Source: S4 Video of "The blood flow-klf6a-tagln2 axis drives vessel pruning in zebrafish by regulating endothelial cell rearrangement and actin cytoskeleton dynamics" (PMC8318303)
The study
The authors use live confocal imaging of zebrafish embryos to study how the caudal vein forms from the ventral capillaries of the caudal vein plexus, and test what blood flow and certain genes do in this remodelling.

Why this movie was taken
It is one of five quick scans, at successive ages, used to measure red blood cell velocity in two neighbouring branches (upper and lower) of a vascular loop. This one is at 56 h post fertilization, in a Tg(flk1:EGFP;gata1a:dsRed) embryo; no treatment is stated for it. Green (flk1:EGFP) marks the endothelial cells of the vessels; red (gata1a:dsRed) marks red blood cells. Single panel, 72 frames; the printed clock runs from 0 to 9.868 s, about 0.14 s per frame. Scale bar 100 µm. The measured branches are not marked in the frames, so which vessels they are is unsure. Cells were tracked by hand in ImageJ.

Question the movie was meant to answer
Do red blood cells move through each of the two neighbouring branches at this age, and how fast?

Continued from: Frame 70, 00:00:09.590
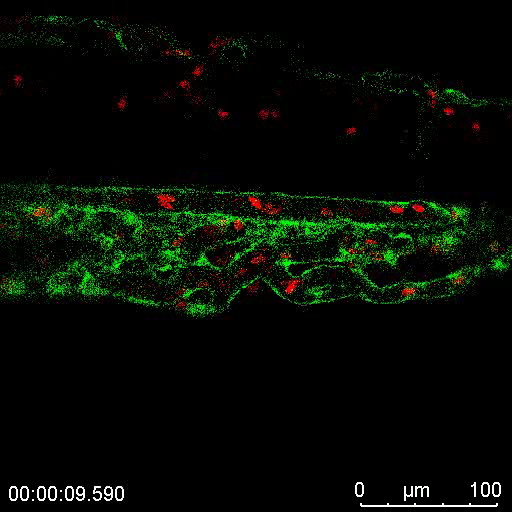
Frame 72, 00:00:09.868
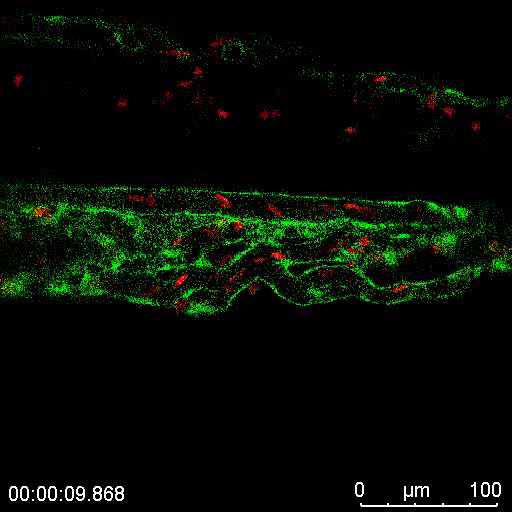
Red cells still run headward through the ventral route as the scan ends. Between 9.590 and 9.729 s, gata1a:dsRed cells leave the bend's crest and several appear by the ring, while two bright ones fill the space between arch and island. These two keep nearly the spacing of the ventral-edge pair before them, which favours a step of about 75–80 µm (roughly 550 µm/s) over the nearest match of about 40 µm (290 µm/s). By 9.868 s one cell sits where the routes meet; it could have come around the arch's tip from below in a short step, or from farther back in either route.

Above the arch's tailward end, a labelled cell hardly moves over the last three frames, suggesting a slow or resident cell. Earlier arrivals and departures still support intermittent flow there, but not a speed ranking. The narrow limb between island and ventral wall ends the scan as it began, without a single red cell entering it.

In the dorsal vessel, one cell moves headward about 26 µm (190 µm/s), matching the earlier steps. Aortic cells cannot be paired confidently. Endothelial walls hold still: remodelling is too slow for a ten-second scan.

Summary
The heart pushes blood tailward along the dorsal aorta, and the caudal vein plexus returns it headward. At 56 h the plexus is still partly a mesh. An arched endothelial wall separates a ventral channel from mesh channels above it, and inside the ventral channel a small endothelial island leaves a wide upper limb and a narrow lower limb against the ventral wall. Gata1a:dsRed cells crossed the upper limb in batches throughout: it nearly emptied at 4.080 s and refilled by 4.489 s, and further batches came at about 5.7, 6.5–6.7, 7.4–7.5 and 7.8–8.1 s. No red cell entered the lower limb in any frame. The route above the arch carried lighter, intermittent traffic (1.806, 4.626, 6.274, 7.366 s), with cells arriving from the tailward mesh (5.172–5.309, 7.644–7.783, 8.478–8.617 s). Both routes appeared to converge at the ventral wall's inward bend at 8.756 s, and cells then spread past the endothelial ring by 8.895 s. Flk1:EGFP walls did not visibly remodel, as expected in ten seconds.

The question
Probably answered, though the branches are unmarked. The likeliest pair is the two limbs around the island: red cells pass steadily through the upper limb and not at all through the lower one. In this study's companion scans of what looks like the same loop, red cells use both limbs at 48 h, enter the lower one less often at 51 h, and are absent from it at 53.5 h. The empty limb here therefore fits a branch being pruned; unlabelled plasma flow cannot be excluded. If instead the routes below and above the arch were measured, both carry red cells. Speeds are limited by sampling, because cells travel far per 0.14 s frame. Across the whole scan, cells above the arch best fit a step of about 60 µm (430 µm/s), clearly above chance. The ventral route fits 60 or 80 µm (420 or 580 µm/s), only just above chance. Nearest-cell matches of 100–250 µm/s are probably too slow. The two routes cannot be ranked.

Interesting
1. The lower limb keeps an open pocket at its tailward end, but endothelial signal bridges island and ventral wall farther headward, so it is probably closing. Lumen collapse is an early step in one form of pruning in another zebrafish venous plexus (PMC4401649). Loss of red cells before closure suggests that flow falls first, as in brain loops (PMC3419171), but this scan cannot show cause. A plasma tracer and z-stacks followed over hours would test it.

2. The route above the arch receives red cells in bursts. Light traffic need not mean regression: in the companion 58.5 h scan a similarly placed channel is full of moving cells, though focal planes may differ. Uneven splitting of cells at junctions is a guess; faster imaging would tell.

3. Some gata1a:dsRed spots never move: between aorta and dorsal vessel, beneath the aortic floor, and apparently just outside the ventral wall. Their immobility is certain; they could be stalled or resident erythroid cells, cells outside vessels, or autofluorescence. Reporter-negative siblings, z-stacks and longer imaging would separate these.

